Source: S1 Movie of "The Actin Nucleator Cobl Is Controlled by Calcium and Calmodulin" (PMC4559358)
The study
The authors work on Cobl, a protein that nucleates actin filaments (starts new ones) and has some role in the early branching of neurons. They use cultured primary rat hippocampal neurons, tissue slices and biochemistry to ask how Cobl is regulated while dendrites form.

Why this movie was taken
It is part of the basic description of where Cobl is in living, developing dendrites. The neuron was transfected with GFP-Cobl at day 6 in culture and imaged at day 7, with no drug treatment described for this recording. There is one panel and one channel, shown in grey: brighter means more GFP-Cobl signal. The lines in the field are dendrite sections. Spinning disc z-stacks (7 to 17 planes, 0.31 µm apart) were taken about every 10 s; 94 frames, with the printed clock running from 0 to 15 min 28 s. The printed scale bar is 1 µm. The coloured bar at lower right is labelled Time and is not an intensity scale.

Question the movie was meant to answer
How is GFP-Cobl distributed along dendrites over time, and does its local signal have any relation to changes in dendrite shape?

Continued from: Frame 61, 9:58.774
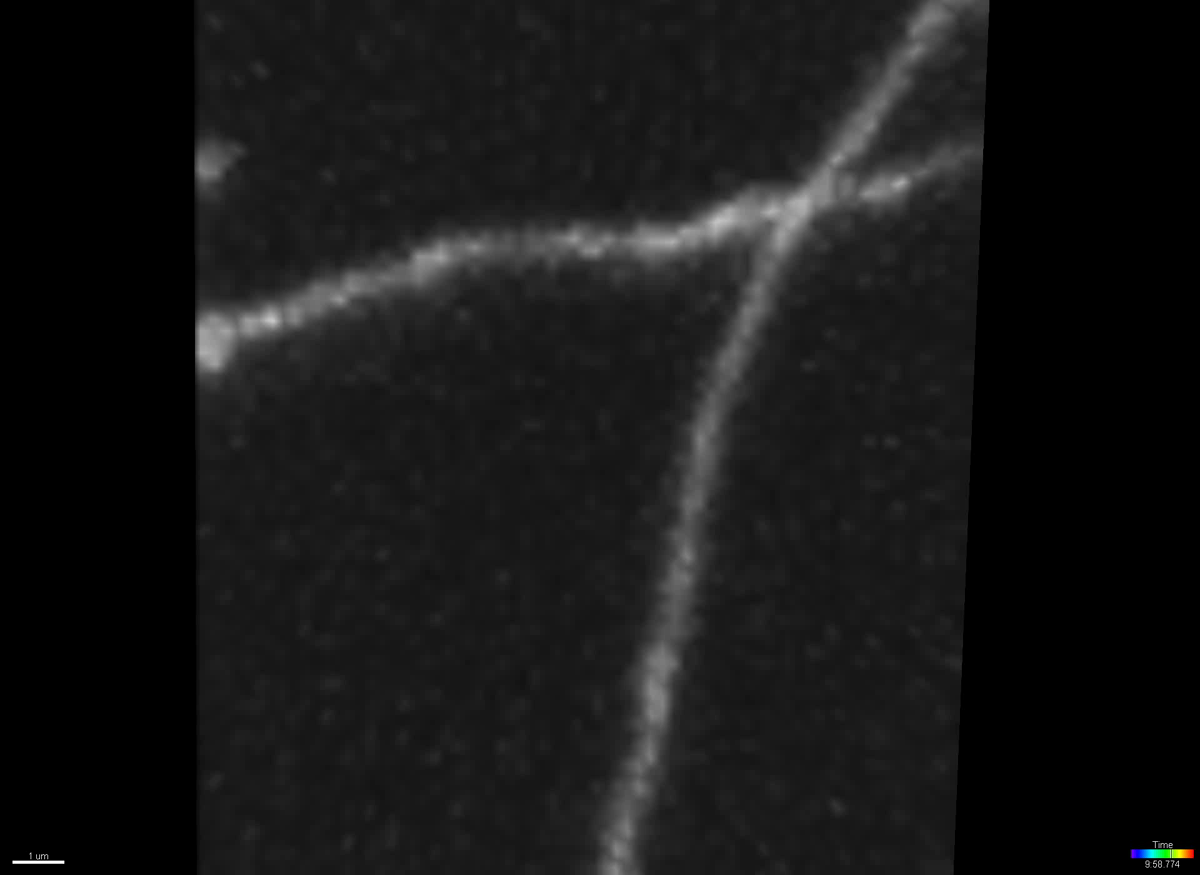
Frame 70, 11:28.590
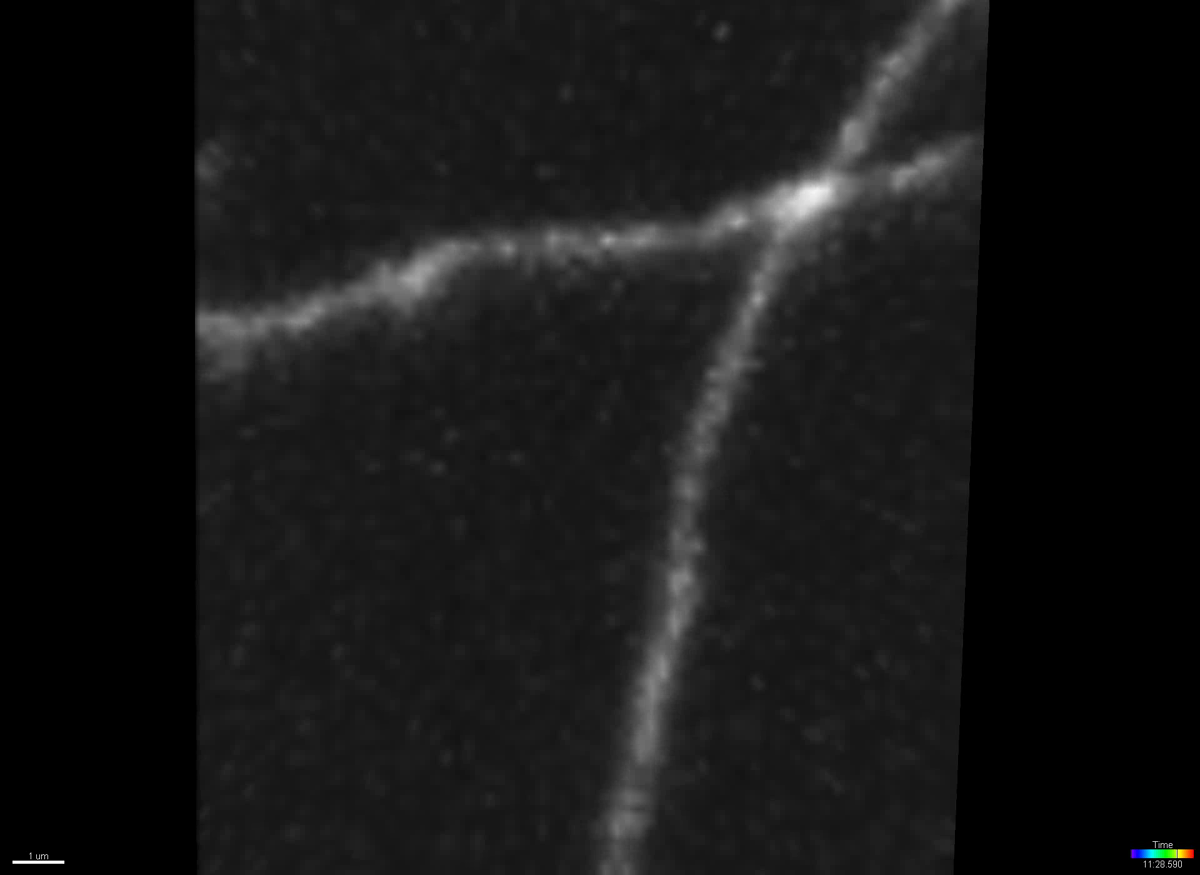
The neuron moves GFP-Cobl along the dendrite into the crossing without launching a protrusion in view. The thick, bright stretch just before the crossing thins and dims from about 10:38, while the crossing brightens progressively into an elongated patch by 11:18 that persists at 11:28. This build-up over tens of seconds fits a mobile Cobl-rich patch or swelling arriving there. Overlap was present throughout, so it cannot alone explain the rise, although closer alignment of the two processes could add to it.

The bulge at the field edge is largely gone by 10:18, failing as a protrusion site; a fainter swelling on the same flank returns by 11:18–11:28. At the bend, a Cobl-containing step forms at 10:18, softens, sharpens at 10:58 and thickens again by 11:28. Its return without a protrusion weakens my suggestion that pulling by the protrusion had shaped it; local actin remodelling or passing cytoplasm is more likely.

The separate process nearly withdraws, and the long process remains unbranched.

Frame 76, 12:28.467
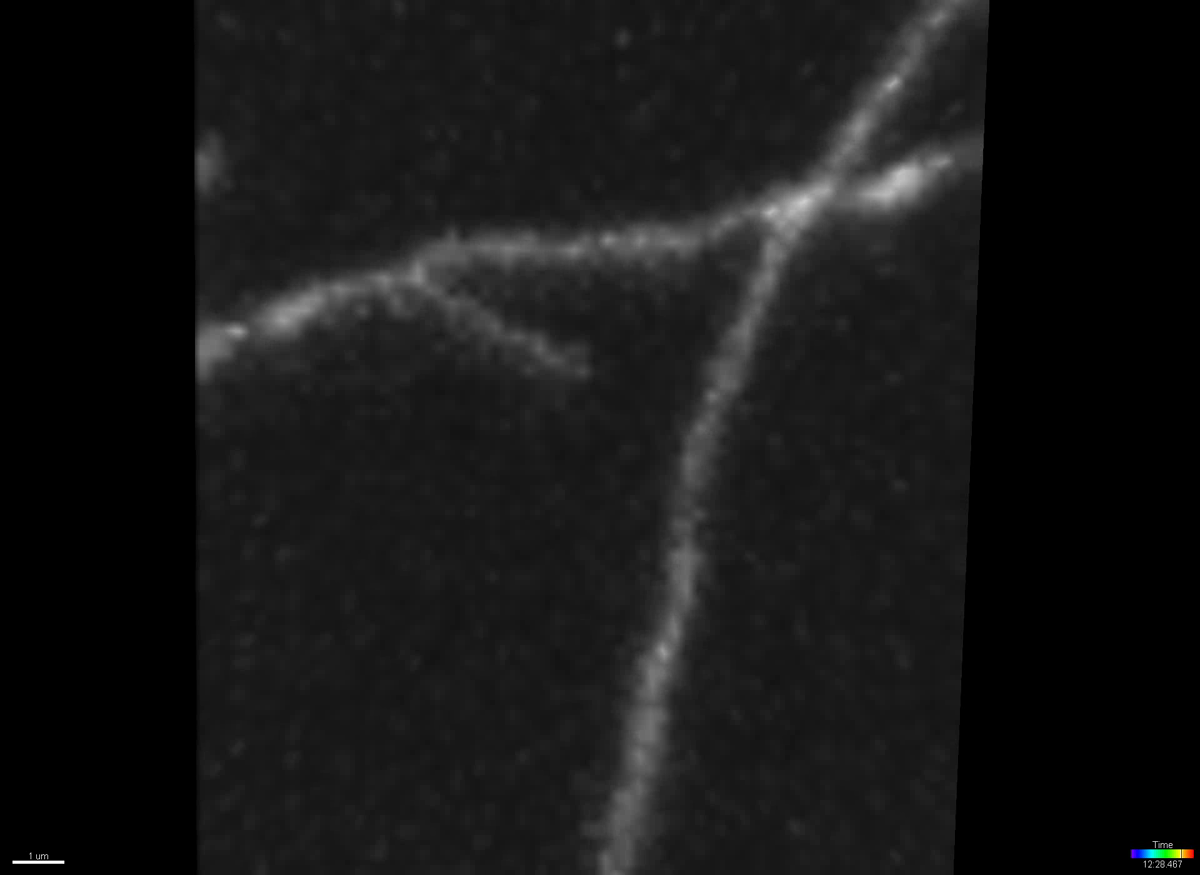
The neuron launches a third protrusion from the bend, about three minutes after absorbing the previous one, so this site remains competent despite full retraction. GFP-Cobl gathers in the swelling there by 11:38 and in a bright outward knob by 11:48. A process about 2.5 µm long follows by 11:58, reaching about 3.4 µm by 12:08. The thickening I attributed to remodelling or passing cytoplasm at 11:28 may thus have been the start of this attempt.

The base then dims while the shaft carries weaker, fairly even GFP-Cobl without a strong tip peak. Swelling, knob and outgrowth repeat the launch at 7:29, but GFP-Cobl peaks at only about 1.6 times the neighbouring dendrite, against more than twice then, and no higher than at 10:58, when nothing followed. Launch therefore does not need a strong local peak. Cobl may still seed filaments that others elongate, though cytoplasm filling and then leaving the knob fits at least as well. The process swings about 50° toward the dendrite, appears shorter at 12:18, then swings partly back to about 3.8 µm, so it is probably not yet stiffened by microtubules.

The Cobl patch at the crossing spreads past it from 11:58 and forms a swelling beyond by 12:28, supporting a mobile patch in a continuous dendrite.

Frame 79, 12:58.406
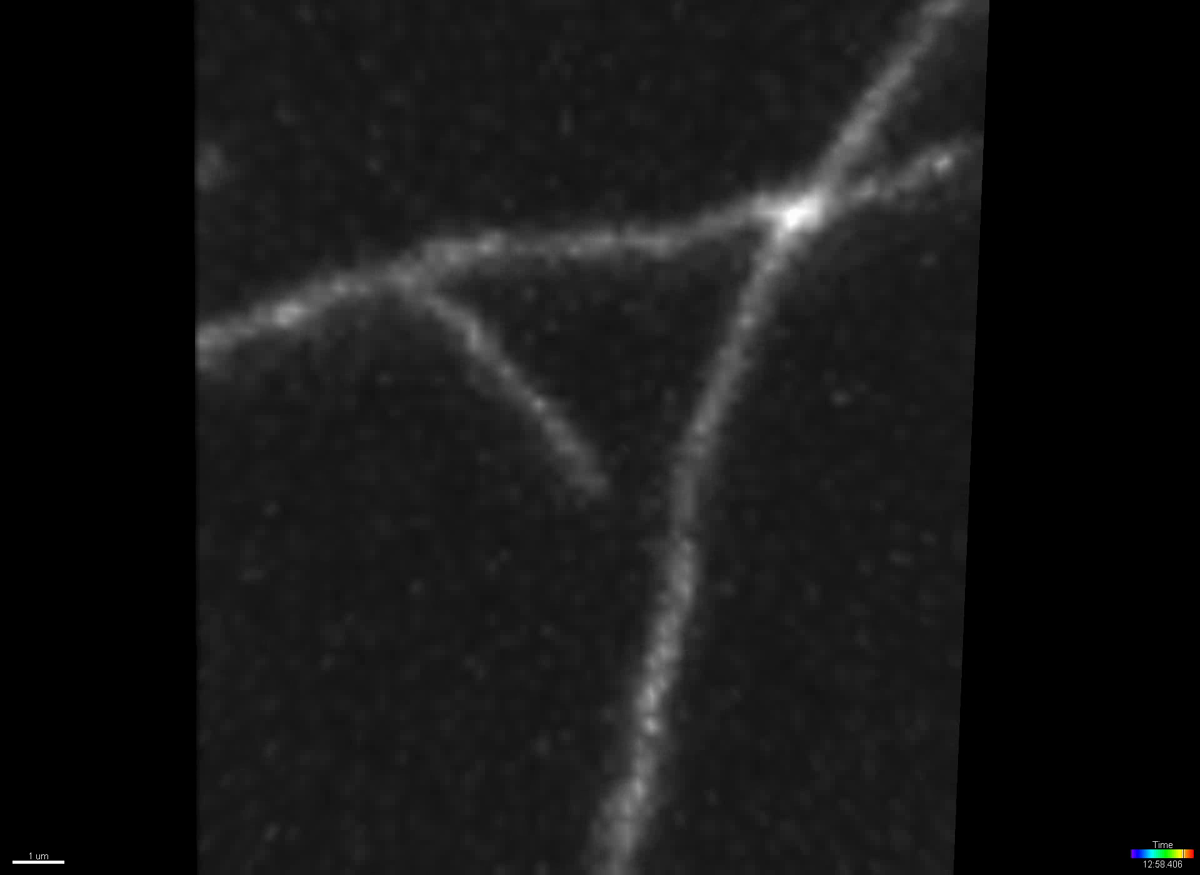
The neuron keeps extending its third protrusion from the bend, taking it past the roughly 3.7 µm that the previous attempt reached there. It grows steadily from about 3.7 to 5.4 µm, close to 0.6 µm per 10 s, as expected for sustained actin elongation, while swinging nearly 20° away from the dendrite. GFP-Cobl does not regather strongly at the base, so this growth does not need a lasting local peak. That fits Cobl acting mainly at initiation, although its weaker pool along the shaft could still contribute. At 12:48 the tip kinks and carries a brief Cobl-rich thickening, which is gone by 12:58 as the process straightens and lengthens; folded or bunched cytoplasm is as likely as a burst of assembly.

The swelling beyond the crossing moves more than 1 µm outward by 12:38, appears back near its earlier place at 12:48, then disperses as the crossing brightens. Such reversals suggest back-and-forth movement of cytoplasm or a Cobl patch rather than one-way transport, though shifting overlap may add to the crossing signal.

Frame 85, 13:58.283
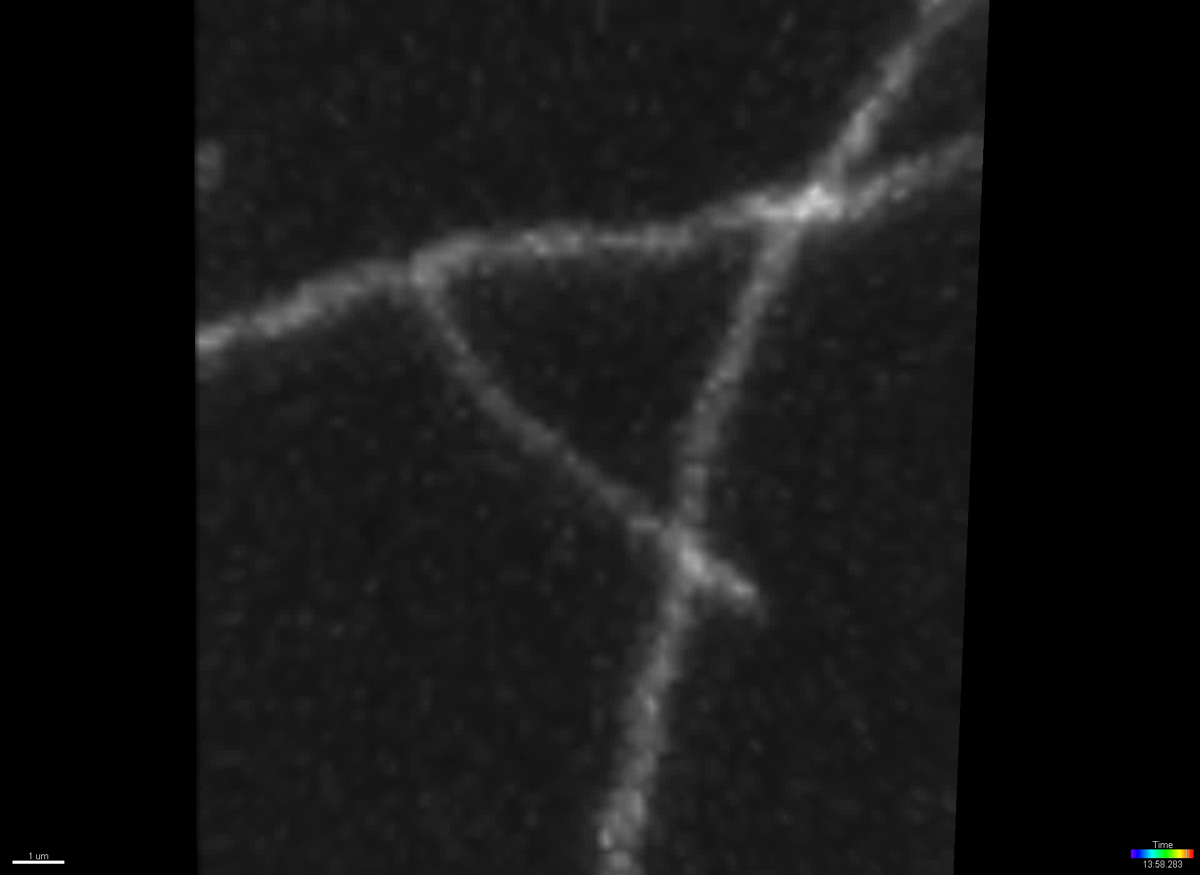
The neuron drives its third protrusion from the bend across to the long process and past it, making it the longest in this recording. After a brief pause, the protrusion grows from about 5.4 to roughly 9 µm, reaches the long process by 13:38 and shows a tip about 1.5 µm beyond it by 13:58. Contact thus neither stops growth nor triggers retraction, and the protrusion probably passes over or under its neighbour. The shaft bows while the tip advances, which suggests it is still flexible and perhaps held where the two touch.

GFP-Cobl stays weak along the shaft, but the segment beyond contact is brighter and thicker. Overlap explains the signal at the contact itself, not the segment beyond, so Cobl may now be joining tip assembly, or cytoplasm may be bunching there. The long process could also have sprouted this segment itself. Cobl brightens at the base around 13:38, well after outgrowth began, so initiation is not its only possible role there.

At the original crossing, the compact Cobl patch spreads along the dendrite.

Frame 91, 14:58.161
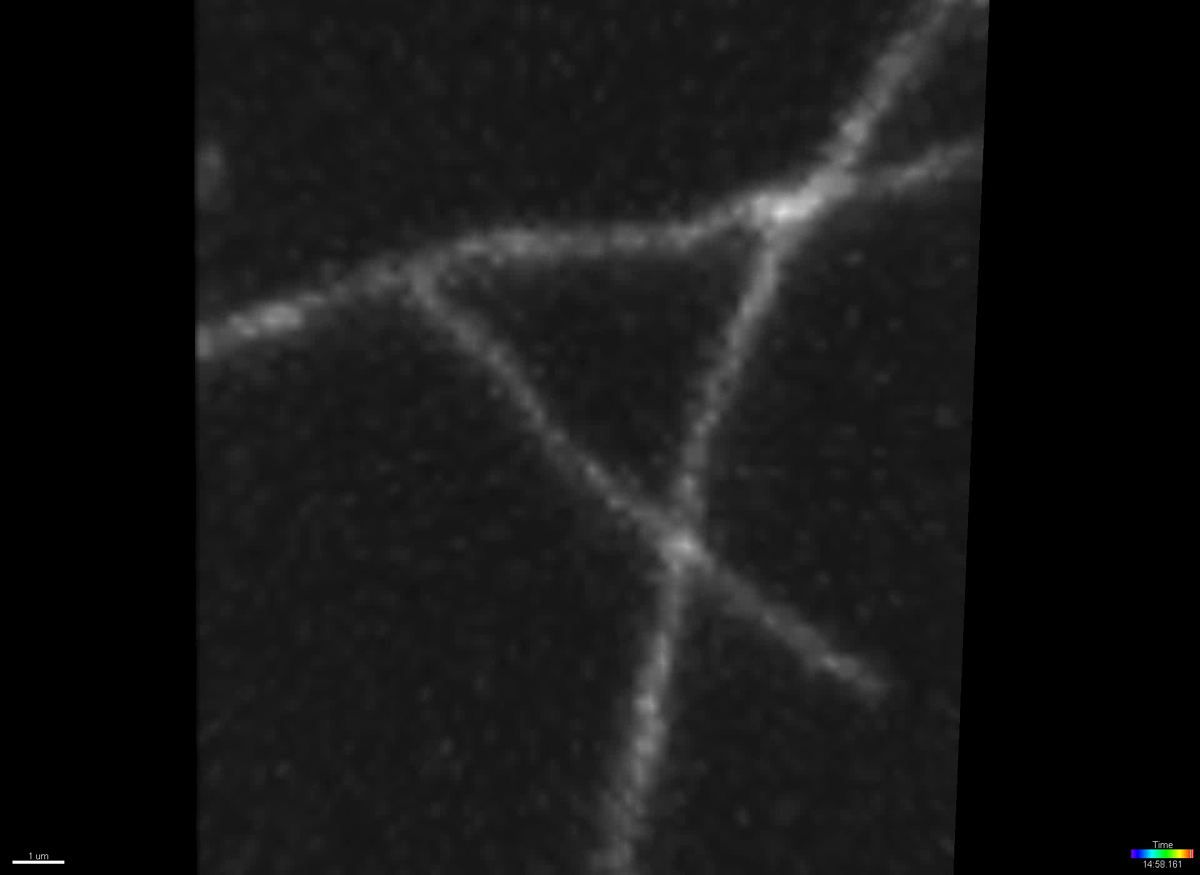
The neuron resumes growing its third bend protrusion, carrying it from roughly 9 to 12 µm. The segment beyond the long process stalls for about 20 s, then lengthens from about 2 to nearly 5 µm, fastest after 14:38 at roughly 1 µm per 10 s. It stays in line with the shaft, which favours one process crossing over a sprout from the long process. Its GFP-Cobl evens out as it extends, so the earlier brightening there was temporary and probably bunched cytoplasm; fast growth needs no strong tip peak.

GFP-Cobl brightens at the contact at 14:28, and by 14:38 a side projection under 1 µm long, bright at its base, stands on the shaft just before it. By 14:48 it is gone, leaving a kink while the tip advances. Cobl may have seeded a failed secondary branch, but a buckled loop straightening out fits equally well.

A Cobl patch also persists in the dendrite between bend and field edge, without outgrowth.

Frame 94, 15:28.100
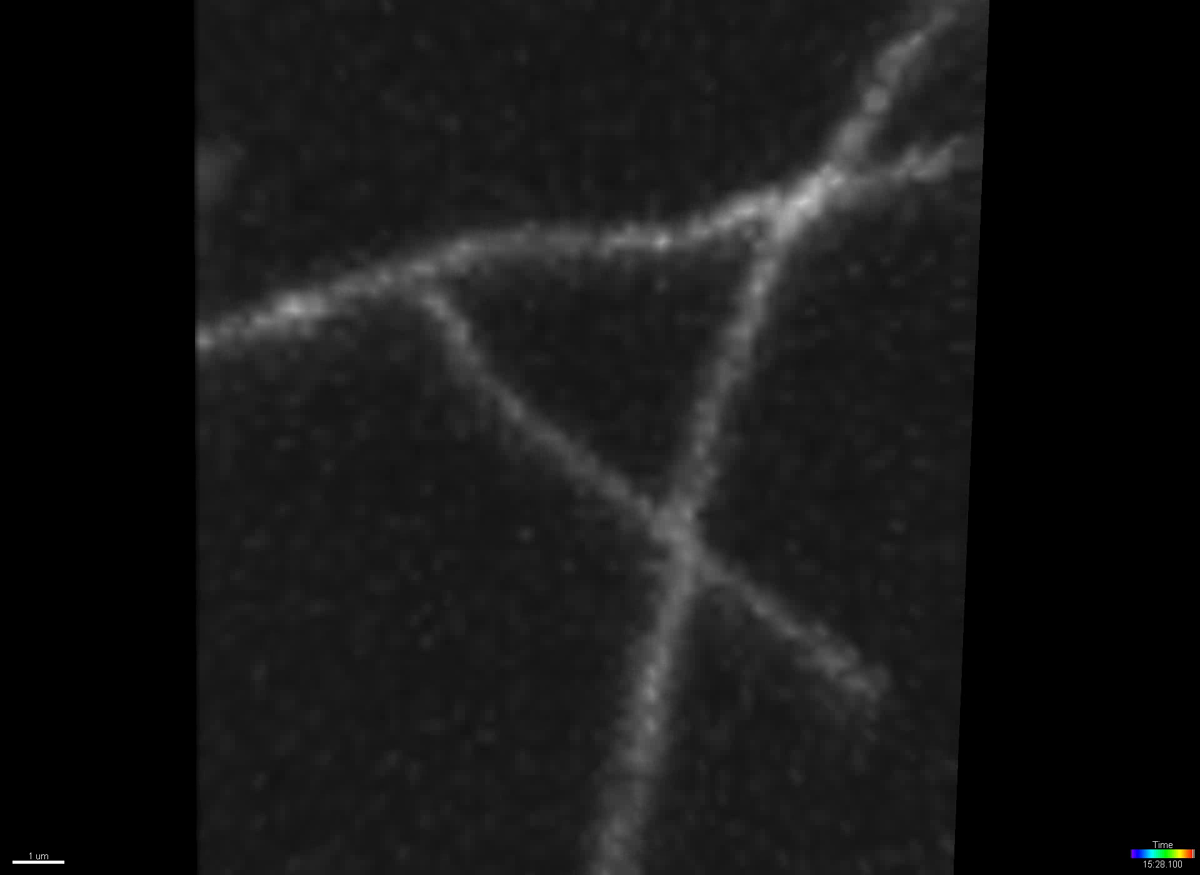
The neuron stops extending the third bend protrusion and holds it near 12 µm, while its tip remains unstable. The segment beyond the long process stays near 5 µm at 15:08, drops to about 4 µm at 15:18, then returns to about 5 µm by 15:28 with a broader, fainter tip. Actin assembly and retraction probably now roughly balance, although tip tilting could exaggerate the dip. The proximal shaft bows during the shortening and stays curved, so it still looks flexible; whether microtubules enter is unknown.

GFP-Cobl rises in the proximal shaft at 15:18, as the tip shortens, then falls, which suits backflow of cytoplasm as well as new assembly. The contact loses its bright spot without producing a branch, while patches persist at the original crossing and between bend and field edge.

Across the recording, Cobl enrichment often precedes or accompanies protrusion, but predicts neither outgrowth nor survival. Its rise before the bend launches at 7:29 and 11:58 is compatible with a role in initiation, though the later rise was small and equal or brighter patches there launched nothing; proving that role needs a volume marker and loss of Cobl.

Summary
The neuron repeatedly tests its surroundings with thin, flexible protrusions, most of which it withdraws. Actin assembly probably extends them, and disassembly with myosin pulling probably retracts them. GFP-Cobl fills the dendrites and also forms patches that move, merge and disperse within tens of seconds. The bend carries a protrusion at 0:00, lost by about 1:20. It launches another at 7:29, which reaches about 3.7 µm and is absorbed by 9:09, and a third at 11:58, which passes the long process by about 13:38 and remains near 12 µm at 15:28. A protrusion near the field edge grows from 4:19 to about 5 µm, collapses, recovers by 6:29 and is only a stub by 7:39. A site on the long process sprouts at least five times between 0:20 and 8:29, never beyond about 1 µm, then stays quiet. Cobl may help seed filaments that other factors elongate.

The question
The movie answers the distribution part clearly: GFP-Cobl is continuous along dendrites but uneven, with changing patches (0:00, 4:19, 6:29, 11:28). It answers the relation to shape partly. Local signal rises before or with protrusion at about 1:50–2:10, 3:50–4:19, 7:19–7:29 and 11:38–11:58, and the base usually dims as the process lengthens. The relation is not strict. At the bend, signal is just over twice the neighbouring dendrite before the 7:29 launch but only about 1.6 times before the 11:58 launch. It is as high as before 7:29 at 5:19 and 6:19 without outgrowth, and about three times after retraction (9:09). Growing tips lack a lasting peak. Without a volume marker, enrichment here cannot be separated from thicker cytoplasm, and causality is not tested. In other recordings of such neurons, Cobl rose some 75–100% above neighbouring dendrite before protrusion while soluble mCherry did not (PMC8282341), so thickness alone is unlikely to explain every rise.

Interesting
1. Two sites are reused: the bend three times, with bases within about 0.5 µm, and the site on the long process at least five times before falling silent for seven minutes. Residual actin, a membrane anchor such as syndapin I or a local signal could keep a site competent. Reuse is fairly certain, its cause unknown. Image Cobl with a volume marker, F-actin reporter and syndapin I, and compare reuse with chance and after Cobl loss.

2. Cobl patches shift along the dendrite, sometimes reversing, notably around the crossing (10:38–12:38). They may be travelling actin-rich swellings or displaced cytoplasm. Movement is moderately certain, because overlap complicates the crossing. Photoconvert Cobl in a patch alongside a volume marker, then perturb actin or myosin.

3. The last bend process survives contact with the long process and grows beyond it, while earlier protrusions collapse. Contact might support it mechanically, or the processes may simply cross at different heights. Any stabilising effect is speculative: it is one case, and its age at the end, about 3.5 min, is close to what the edge protrusion reached without visible contact. Examine z-sections, label microtubules with EB3, and compare survival with and without contact over longer recordings.

